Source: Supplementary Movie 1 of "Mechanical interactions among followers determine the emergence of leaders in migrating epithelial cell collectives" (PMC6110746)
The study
The authors grow confluent epithelial monolayers inside a confinement, lift the confinement off so that the sheet can migrate into free space, as a model of wound healing, and study how leader cells arise at the margin. They define a leader as a margin cell with a large lamellipodium that moves ahead of the others, called followers.

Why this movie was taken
It is part of the basic description of the migrating sheet over time, without force maps. The cells are most likely untreated MDCK II (canine kidney) cells; the caption does not name the line or the substrate. It is a single phase-contrast panel with no fluorescent marker. In the first frame the monolayer is on the left and the cell-free area on the right. A clock in minutes is printed, 0 to 775 min, about 5 min between distinct images (inferred); whether 0 min is exactly the moment of confinement removal is not stated. A printed 'Phase' label gives the authors' own staging. No scale bar is visible in the frames supplied.

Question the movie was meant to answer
How do the margin of the sheet and the cells behind it change over time once the confinement is gone?

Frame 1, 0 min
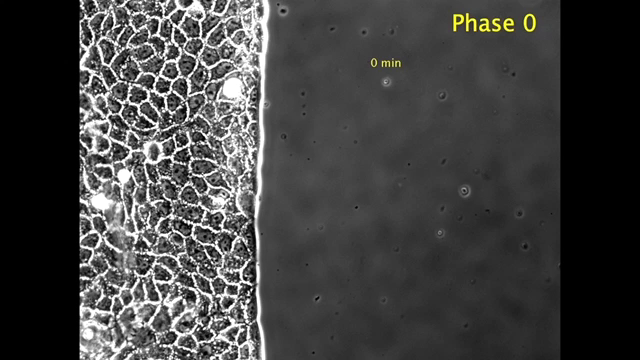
This is a confluent epithelial sheet, most likely MDCK kidney cells, in which neighbours are joined by cadherin-based junctions coupled to actomyosin. In such sheets the junctions carry mechanical tension from cell to cell, while integrin adhesions grip the substrate. Crowding and contact on all sides normally limit spreading and net movement. Removing a confinement gives the margin cells a contact-free side, where Rac-driven actin polymerisation can push out lamellipodia, and pulling or loosening can then pass backward to the followers. The experiment asks how the margin picks out leader cells, and whether the cells behind have a part in that choice.

At this moment, labelled Phase 0, the sheet still keeps the shape of its confinement. The margin is nearly straight, no cell has moved ahead of the others, and none shows a broad lamellipodium. The intense rim in phase contrast suggests a thick, steep edge rather than a thin, spread one. Behind it the cells are compact polygons with clear nuclei and nucleoli, and those in the outermost rows look smaller and narrower, probably packed against the former barrier. A few rounded, highly refractile cells are probably dividing or dying and being extruded; one frame cannot separate these. No margin cell is yet recognisable as a future leader.

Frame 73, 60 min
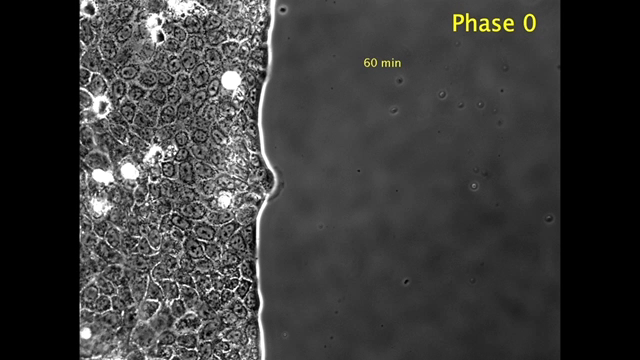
The sheet is still mostly holding its line, but one short stretch of margin has broken the symmetry. From about 30 min the cells there begin to bulge into the free space, and by 60 min the bulge carries a faint, thin fringe beyond the bright rim, probably an early lamellipodium built by local actin polymerisation. The margin near the top creeps forward slightly, while the rest hardly advances, so free space alone has not set all margin cells moving at once. The bulge is a candidate leader site, though the authors still label this Phase 0.

Followers are already involved. From about 40 to 50 min several rows directly behind the bulge start to move outward, covering about a quarter of the bulge's distance by 60 min, whereas equally deep cells below it stay put and those above move less. The bulge starts slightly earlier, so it may be drawing them, but followers crawling or pulling on the margin could look the same.

Behind the margin, the cells lose most of their bright borders within 20 to 30 min, less completely in the lower part. They are probably flattening and closing narrow clefts as they recover from handling, though a focus shift could contribute. The refractile cell near the margin stays round throughout, longer than most mitoses, which favours a dying or extruded cell.

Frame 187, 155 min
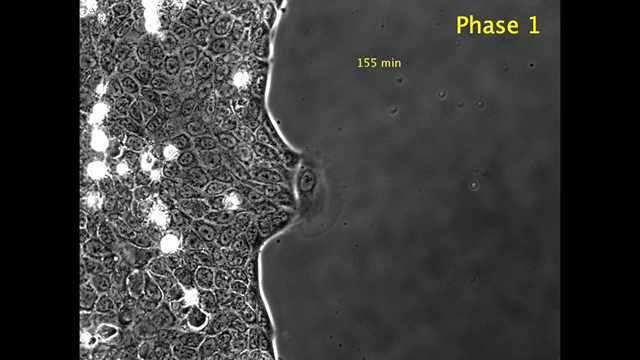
One margin cell has now become a leader, and the early bulge proves to have been its site. Its fringe is an unmistakable lamellipodium by 75 min and fans out broadly by 120 min; the authors' Phase 1 begins at 80 min. By 155 min the cell is so flat that its nucleus shows clearly ahead of the bright rim, consistent with Rac-driven actin polymerisation and new integrin adhesions.

The followers respond locally. Cells just behind, already moving outward, converge on the bulge by about 75 min, and elongation toward the leader later spreads several rows back. Junctions probably carry its pull, though active crawling or pushing by followers could look the same. The adjoining margin is drawn into smooth concave flanks, perhaps held by a tensed actomyosin cable, while margin farther away advances only slightly.

A cell beside the bulge rounds up, then by about 105 min gives way to two cells, so it divides. Deep behind the lower flank three other cells contract and become bright and refractile between about 120 and 155 min, which favours death or extrusion within the crowded sheet, though one frame cannot settle the latest. The long-lived refractile cell near the margin also remains round.

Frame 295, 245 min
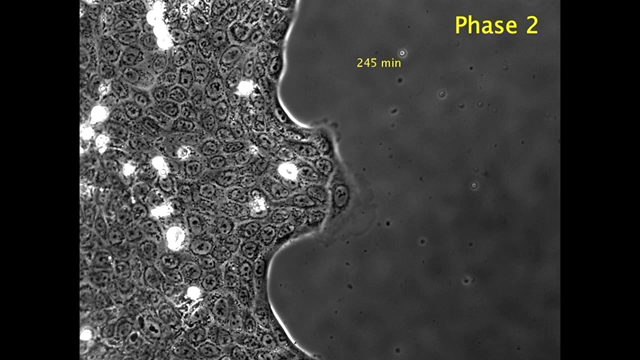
The leader is now advancing as the tip of a multicellular protrusion, and the authors' Phase 2, which they define by new leaders appearing in the outgrowth, begins at 190 min. Its nucleus moves steadily outward, slightly faster after 185 min, behind a persistent broad lamellipodium. From about 200 min its upper neighbours lose their thick rim and form a thin-edged shoulder, so the tip widens to several cells, probably because they too are flattening and gripping the substrate.

Motion now reaches the followers: a refractile cell or body several rows back travels nearly as far as the leader, while others deeper in the sheet move much less. This gradient fits tension passed backward through junctions, though followers may also crawl or push. The sheet far below the leader advances too, so the response is not confined to one site.

One follower a few rows behind the leader shrinks abruptly into a dark spindle at about 160 min and is refractile by 170 min, leaving a brief cleft that closes by about 200 min. It then stays round and refractile, suggesting death or extrusion more than mitosis. Deep behind the lower flank another cell splits into two lobes at about 165 min, probably dividing.

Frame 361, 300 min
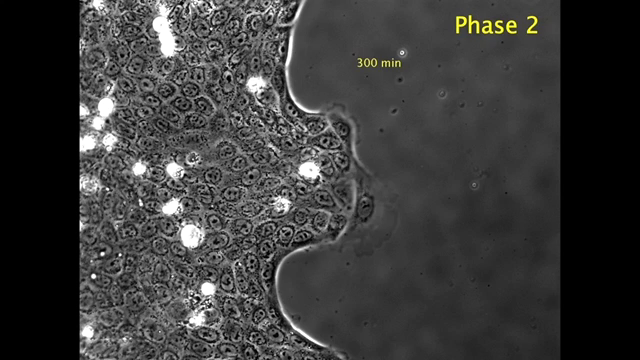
The protrusion now lengthens as one unit, and more of the sheet behind is moving with it. The leader advances steadily, drifting toward the lower side where its ragged lamellipodium reaches farthest. The nearest refractile bodies keep almost the same pace, while those many rows back cover roughly half that distance and those farthest back less. If these bodies ride with the cells beneath them, the tissue is being stretched along the protrusion's axis. That supports tension spreading through junctions, although active follower crawling could produce the same gradient.

The leader is no longer the only flattened cell at the tip. By about 290 min a cell at the upper shoulder also shows its nucleus ahead of a bright rim, behind its own thin fringe, so it is probably gaining traction too.

The concave flanks advance much less and stay smooth and steep-edged, so the protrusion deepens. Some cells behind the lower flank move farther than the flank itself, which fits an edge restrained by a contractile actin cable, though no actin is labelled.

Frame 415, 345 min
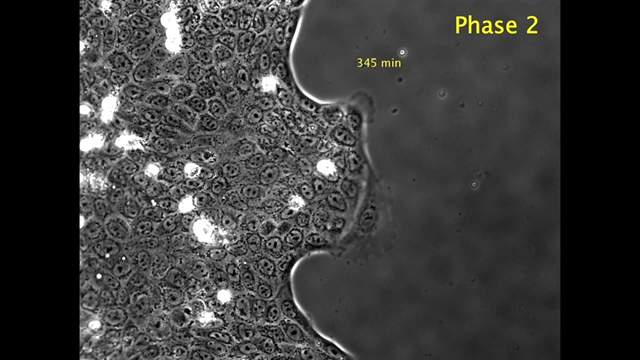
The leader has almost stopped advancing while the sheet behind it catches up. Its nucleus now shifts mainly sideways, toward the lower flank, and its ragged lamellipodium gains no clear ground. The refractile bodies among the followers keep moving outward, many of them several times farther than the leader's nucleus, including some well back in the sheet. This reverses the earlier front-to-back gradient, so the leader's pull alone no longer explains the motion; followers are probably crawling or pushing, perhaps after earlier tension mobilised them. The leader may be repolarising or losing traction.

The lower flank now advances nearly as fast as those followers, making the protrusion shallower on that side, while the upper flank lags. The upper shoulder also advances, with a new thin fringe at its corner.

A follower near the lower side of the protrusion divides: by 330 min it has two lobes separated by a bright cleft, then two apposed daughters lying roughly along the migration axis. Proliferation therefore continues inside the moving tissue.

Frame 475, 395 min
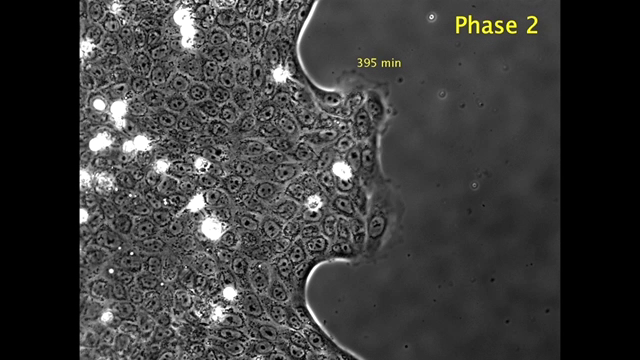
The protrusion is becoming a broad, multi-leader front, because cells at its upper shoulder now outpace the original leader. The shoulder's nuclei move outward and toward the upper flank at about twice the leader's outward pace. Ragged fringes spread around that corner where a steep rim had been, so these cells have probably built Rac-driven lamellipodia and their own traction. The leader resumes slowly after about 360 min, still slipping toward the lower flank. With its two corners diverging, the tip widens.

Followers just behind the tip move almost as fast as the shoulder, and those deeper move at roughly half to two-thirds of that pace. Part of the front-to-back gradient has therefore returned, fitting pull from the new front as well as follower crawling; the leader alone cannot account for it. Several cells behind the shoulder lengthen toward it, as expected if they are under tension.

The lower flank again keeps up with the nearest followers, while the upper flank lags, perhaps still restrained by an actin cable.

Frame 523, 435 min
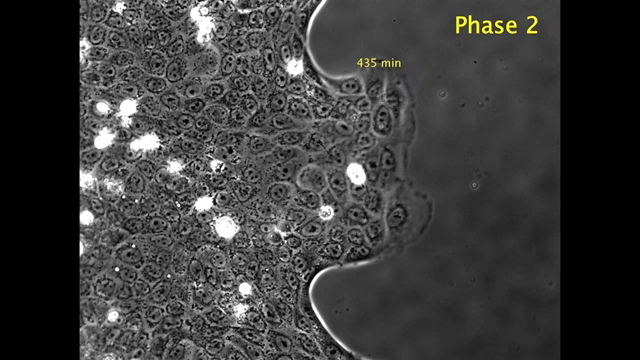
The original leader has regained traction and again sets the farthest point of the front. Its lamellipodium fans out first, mostly by 415 min, and its nucleus then moves outward faster, as expected when Rac-driven protrusion and new adhesions precede forward pulling of the cell body. Its slip toward the lower flank has reversed, so the earlier stall was a pause rather than a loss of leader behaviour.

The shoulder and the cells between now keep pace with it behind a nearly continuous thin fringe, so the tip advances as one broad front. Followers cover roughly two-thirds of that distance, and many of the deepest less, so the front-to-back gradient persists. The upper flank advances modestly while the lower barely moves, the reverse of 395 min; edge restraint therefore probably varies with time.

A follower behind the lower flank loses its clear nuclear outline from about 415 min, and at 435 min two dark bodies lie on either side of a bright cleft, so it is most likely dividing. Nearer the tip, another cell becomes rounder and smoother but still shows nucleoli, so mitosis is doubtful there.

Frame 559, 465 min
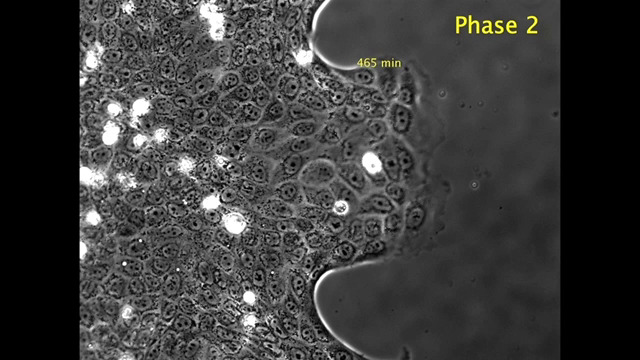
The protrusion now advances as a coherent front, with traction shared among leader and shoulder cells. The leader's nucleus and the main shoulder nucleus move steadily outward at nearly the same pace. The recess between their lamellipodia also moves outward, consistent with several cells sustaining actin-driven spreading. Both flank hollows advance only about a quarter to a third as far, so the protrusion deepens, while its upper side also widens.

Refractile bodies just behind the tip nearly match the front, and many deeper ones cover roughly half its distance. Some veer toward the nearer flank, so the tissue spreads sideways too. One follower several rows back extends a broad, smooth, granule-poor face toward the tip, possibly a cryptic lamellipodium, which would favour crawling as well as being pulled.

That rounded follower enlarges without dividing and still shows nucleoli, so it is probably not in mitosis. The follower behind the lower flank does complete its division: the bright cleft closes and by 465 min two granular, re-forming nuclei lie side by side. Cells therefore keep dividing among moving neighbours without opening a lasting hole.

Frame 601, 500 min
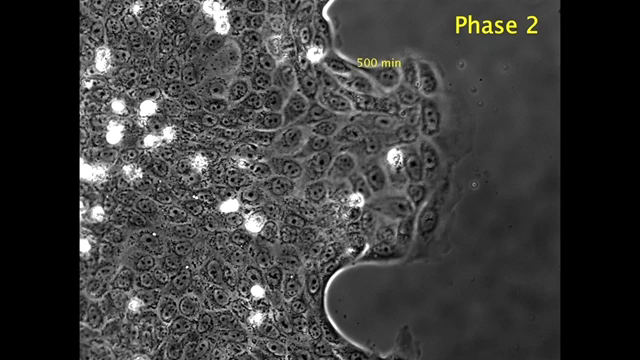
The shoulder cells have taken over as the fastest part of the front, so leadership is again shifting within a group. Their nuclei advance about twice as far as the original leader's, behind a broad lamellipodium that now levels the tip. The leader keeps moving but slowly and lies elongated along the margin, with a bright border separating it from its followers. Some followers several rows behind outpace its nucleus, so its pull alone cannot be driving them; shoulder traction and follower crawling probably contribute.

The lower hollow moves at under half the shoulder's pace, the upper one more nearly keeps up, and cells along the upper flank lengthen toward the tip, as expected under tension.

The enlarged, smooth follower flattens into a polygon without dividing. Two others, one beside the small refractile body and one near the lower flank, lose their nucleoli from about 480 min and turn granular with dark condensed centres by 500 min, with a bright cleft beside the lower one; both are probably in mitosis. A third near the upper flank turns granular in the same period. A thin outgrowth enlarges from the far lower margin, possibly another protrusion.

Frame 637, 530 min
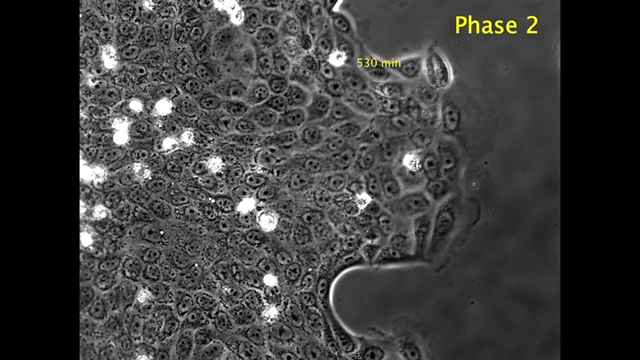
The original leader has picked up speed again, and the movement now reaches deep into the sheet. From about 515 min its lamellipodium fans out over new ground, and its nucleus nearly matches the shoulder's main nuclei, so leadership again looks shared. Many refractile bodies far behind travel almost as far as the front, largely flattening the earlier gradient. If they report the cells beneath, followers are probably crawling or relieving crowding, rather than only being stretched by pull from the tip.

At the upper corner, cells lose their spread fringe and become narrow and bright-rimmed by 520 to 530 min, suggesting contraction or weakened adhesion. The upper flank nevertheless keeps pace with the front; the lower hollow lags, lined by an elongated cell, as a tensed edge could produce.

The far lower outgrowth now contains a nucleus behind a thin fringe, supporting a second leader-like protrusion. Three followers, one beside the small refractile body, one near the lower flank and one near the upper flank, each split into two dark daughters across a bright cleft between about 510 and 520 min, and neighbours mostly close the clefts by 530 min. Proliferation thus continues inside the protrusion while the sheet stays continuous.

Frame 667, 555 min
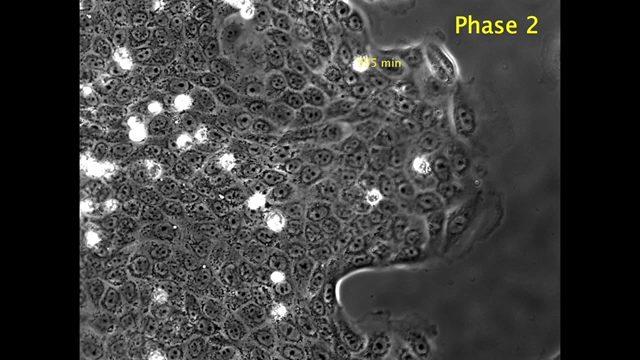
The front keeps advancing as a shared unit while cells behind now move as fast as it does, or faster. The leader's nucleus and the main shoulder nucleus move outward almost equally. The leader's lamellipodium gains more ground than its nucleus, as expected if actin-driven protrusion leads and traction on new adhesions pulls the body after it.

A second group of cells now faces the sheet. By 540 min a thin lamellipodium with a steep body behind it pushes in from the far side of the free space opposite the upper corner, and by 550 min another edge appears opposite the lower corner, so the gap is probably being closed from both sides.

Several refractile bodies deep in the upper sheet slightly outpace both nuclei, while those midway cover only about half to three-quarters of that distance. If they report the cells beneath, the rear is closing on the middle, which favours follower crawling or pressure from crowding over tip pull alone. Yet some mid-sheet cells lengthen toward the front, so tension probably coexists.

The upper corner cell stays compact and bright-rimmed and advances little, supporting its loss of traction. The lower hollow also lags, but it narrows as the far lower outgrowth spreads a ruffled fringe toward the main protrusion. The new daughters flatten back into the sheet.

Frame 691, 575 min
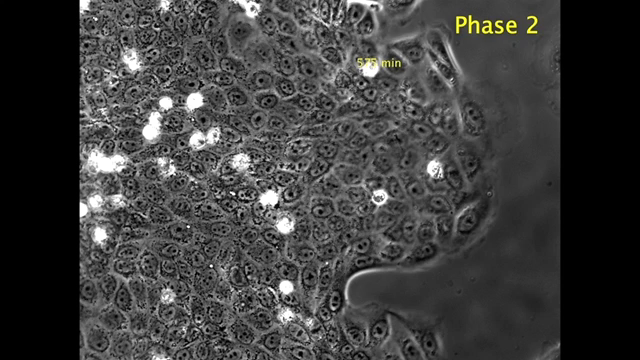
The leading cells keep hauling their bodies outward, but their lamellipodia now shrink. The leader's nucleus gains at least as much ground as the main shoulder nucleus, yet its broad fan pulls back to a narrow, smooth rim, mostly near 575 min. The shoulder's fringe also thins. Adhesions at the outer edge probably let go, or actomyosin contraction outpaced actin assembly; a focus shift could exaggerate the loss. Earlier, retracted fringes regrew, so this need not end leadership.

Followers keep coming: many deep refractile bodies match or slightly outpace the leader's nucleus, and the one just behind the tip is among the fastest, while a mid-sheet body covers only about two-thirds as far. This again favours follower crawling or crowding alongside tip pull.

The lower hollow now nearly keeps pace. Beside it, the far outgrowth loses ruffled fringe and its cells become pointed, as tension could produce. The upper corner cell lengthens into a thin, bright-edged strip along the margin, probably stretched. Opposite that corner the approaching cells bring a nucleus into view behind their lamellipodium. Near the lower flank the recent daughter cells spread and regain clear nuclei without leaving a gap.

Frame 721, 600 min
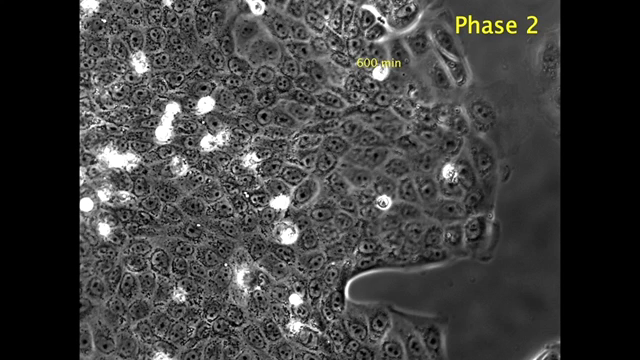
The shoulder cells are again outpacing the original leader. Two shoulder nuclei move outward about one and a half to two times as far as the leader's, which also slips toward the lower flank. The leader has not rebuilt its broad fan: its body becomes compact and bright-bordered behind a narrow, folded fringe, so contraction or edge detachment probably exceeds actin-driven spreading. Yet many deep refractile bodies match the shoulder's pace, while some mid-sheet ones lag, again favouring follower crawling or crowding alongside tip pull.

The lower hollow stays put as the flank above it straightens, as a tensed edge could produce. The far lower outgrowth spreads a thin fringe again, so its earlier retraction was temporary. An edge cell also moves into the upper hollow, narrowing it. The opposing cells keep approaching opposite both corners, and a thin edge at the upper one spreads toward the shoulder's lamellipodium.

Deep behind the lower flank, a follower whose nucleus has lost its nucleoli becomes granular, with a dark condensed centre beside bright cytoplasm from about 580 min. This is probably a cell entering mitosis rather than one dying.

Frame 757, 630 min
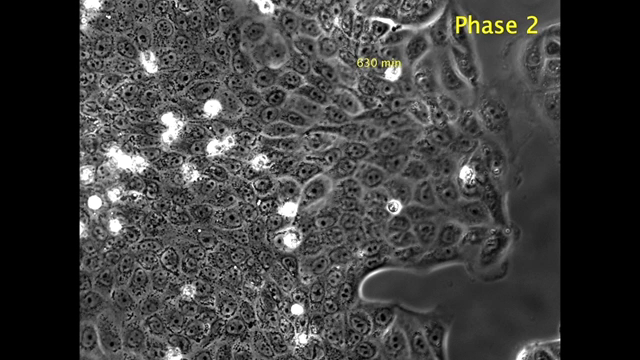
The original leader again moves faster than its neighbours, obliquely toward the lower side, although the shoulder nuclei remain slightly farther out. Its nucleus gains more outward ground than the uppermost shoulder nucleus, and by 630 min the compact body sits behind a wider, ragged fringe, so spreading and traction have probably resumed. The margin cell between them becomes a narrow, bright-edged strip, as expected if tension stretches it.

At the upper corner, the bright-edged strip widens and loses its thick rim, so those cells are probably regripping.

Deep followers now mostly lag the leader, and several behind the lower flank veer toward it. The lower hollow's apex advances about as fast as the shoulder nucleus and its edges become wavy, arguing against a uniformly tensed cable.

The granular follower divides: at about 605 min a bright cleft separates two halves, and by 620 to 630 min two daughters lie side by side and flatten, so the sheet stays sealed.

The opposing group opposite the upper corner now shows several nucleated cells, and its thin edge nears the shoulder, though contact is unclear.

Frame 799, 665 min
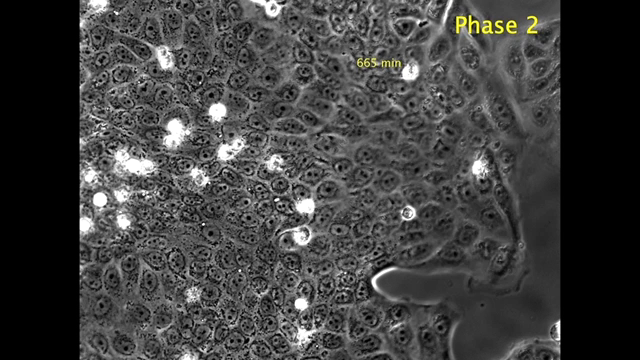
The protrusion is now probably meeting the opposing cells at its upper corner, while the original leader turns increasingly toward the lower side. The cells across the upper gap and the shoulder's fringe close on each other from about 640 min, and by 665 min only a faint oblique boundary separates them. In other epithelia such contact suppresses lamellipodia and lets junctions form; here, overlap remains possible.

The leader's nucleus shifts about one and a half times as far sideways as outward, after about 650 min behind a broad lamellipodium facing outward and downward, as expected if it repolarises its Rac-driven actin. The margin cell linking it to the shoulder lengthens further, supporting stretch.

Many upper and central followers move outward farther than the leader's nucleus, but the deepest cover less than half of their distance. Mobile followers therefore cannot be explained by this leader alone. The lower hollow's apex keeps pace with many followers, and the leader's fan narrows its mouth. Smooth, bright-bordered followers flatten into the sheet, so those states were transient.

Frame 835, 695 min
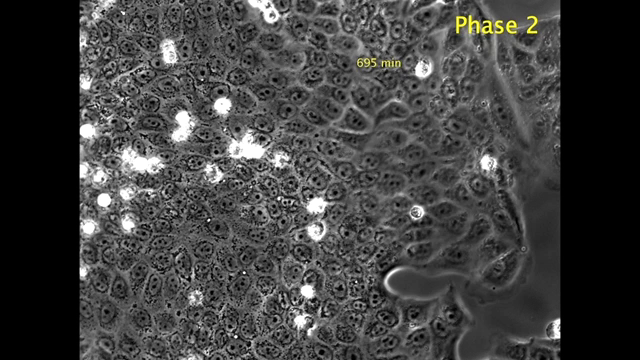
The leader has nearly stopped moving outward while the sheet behind it closes up. Its nucleus mainly slips toward the lower side, its fan shrinks to a narrower fringe, and its body becomes compact and bright-bordered, so contraction or edge release probably exceeds actin-driven spreading. Many mid-sheet refractile bodies outpace it, the deepest moving less, again implicating follower crawling or pushing. Several followers behind the shoulder gain bright borders, perhaps from compression.

The lower hollow's apex also outpaces the leader, and its mouth narrows as a neighbouring cell extends a point toward the leader's rear, so the free space is becoming enclosed. At the upper corner the shoulder barely advances against the opposing cells and the bright gap shrinks to a sliver; this fits contact inhibition, though junctions cannot be seen.

Deep in the sheet, a follower beside a refractile cluster becomes dark and contracted by 680 min, pulls from its neighbours, and is refractile by 695 min, suggesting death or extrusion more than mitosis.

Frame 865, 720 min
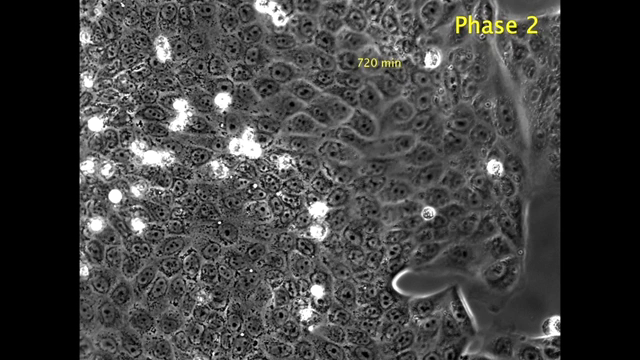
The leader has all but stopped, its nucleus barely moving, while the margin beside it catches up, so the front is flattening. The thin, bright-edged strip linking leader and shoulder spreads outward into a straight edge, mostly after 705 min. Followers just behind still advance, and the lower hollow's apex moves with them. At the upper corner the shoulder nucleus creeps only slightly outward against the opposing cells, whose thin edge extends along the remaining free space; this again fits contact inhibition.

Deeper, motion is no longer uniform. The deepest bodies behind the middle of the front and several in the lower sheet move outward almost as far as those near the tip, several between scarcely move, and some in the upper deep sheet slip backward. If they report the cells beneath, the rear is compressed in places while tissue nearer the front stretches. Bright borders spread there among lengthened cells, so my earlier suggestion of compression now looks less likely.

The far lower outgrowth's point reaches the leader's rear, nearly closing the hollow, and its edge turns steep and straight from about 710 min, probably contracting.

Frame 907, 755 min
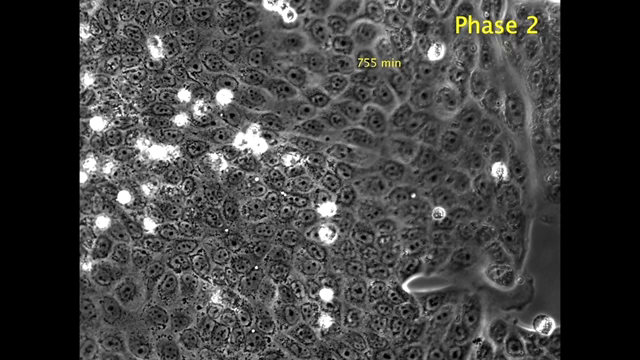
The sheet is now closing space more than advancing its tip. The leader's nucleus hardly moves, yet by 750 to 755 min the cell spreads a broad, ruffled fringe outward and toward the lower side, so it still builds a lamellipodium without pulling its body forward. Many central and lower followers, and the hollow's apex, keep moving outward, while the body nearest the tip covers about half as far. This favours follower crawling or pushing into a slowed front; upper deep bodies barely move or slip backward.

The lower hollow shrinks to an enclosed slit as the far outgrowth's steep edge gives way to thin, spread contact with the leader's rear, mostly after 740 min. Its earlier contraction was therefore transient. At the upper corner, opposing cells fill most remaining space, but the seam persists without obvious mixing.

An upper follower divides: at 730 min a bright cleft parts two dark halves, and by 755 min at least one daughter has a clear re-formed nucleus, with no gap left. A deep refractile cluster abruptly separates by 755 min, showing such bodies can shift independently and report cell motion imperfectly.

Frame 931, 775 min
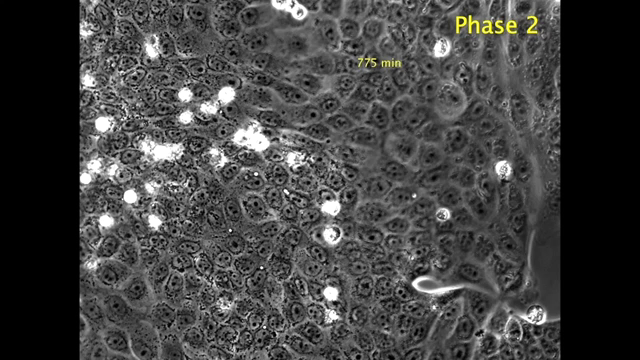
The movie ends with the sheet enclosing the remaining space and its original leader losing its distinctive form. The leader's ruffled fringe shrinks from about 760 min, leaving a bright rim beside its lowered, compact body and only a small, faint remnant by 770 min. By 775 min that rim has dimmed and the body blends with its neighbours. The lamellipodium probably retracted as contraction or loss of adhesion outweighed actin assembly, and the cell then flattened, although thinning or a focus shift could hide some of the fringe. The retreat comes as the fringe reaches the opposing cells below, so contact could also have suppressed it.

Most tracked refractile bodies, from the lower deep sheet to near the tip, still move outward by similar amounts, while several upper deep ones barely move. Followers therefore keep coming without a prominent leader, favouring crawling or pushing alongside any pull from the front.

The enclosed slit narrows and its apex advances, as closure by surrounding cells would produce. The far lower margin also rises toward the leader. The upper seam dims but persists, so fusion remains unproven. Two followers behind the shoulder round and enlarge without visibly dividing.

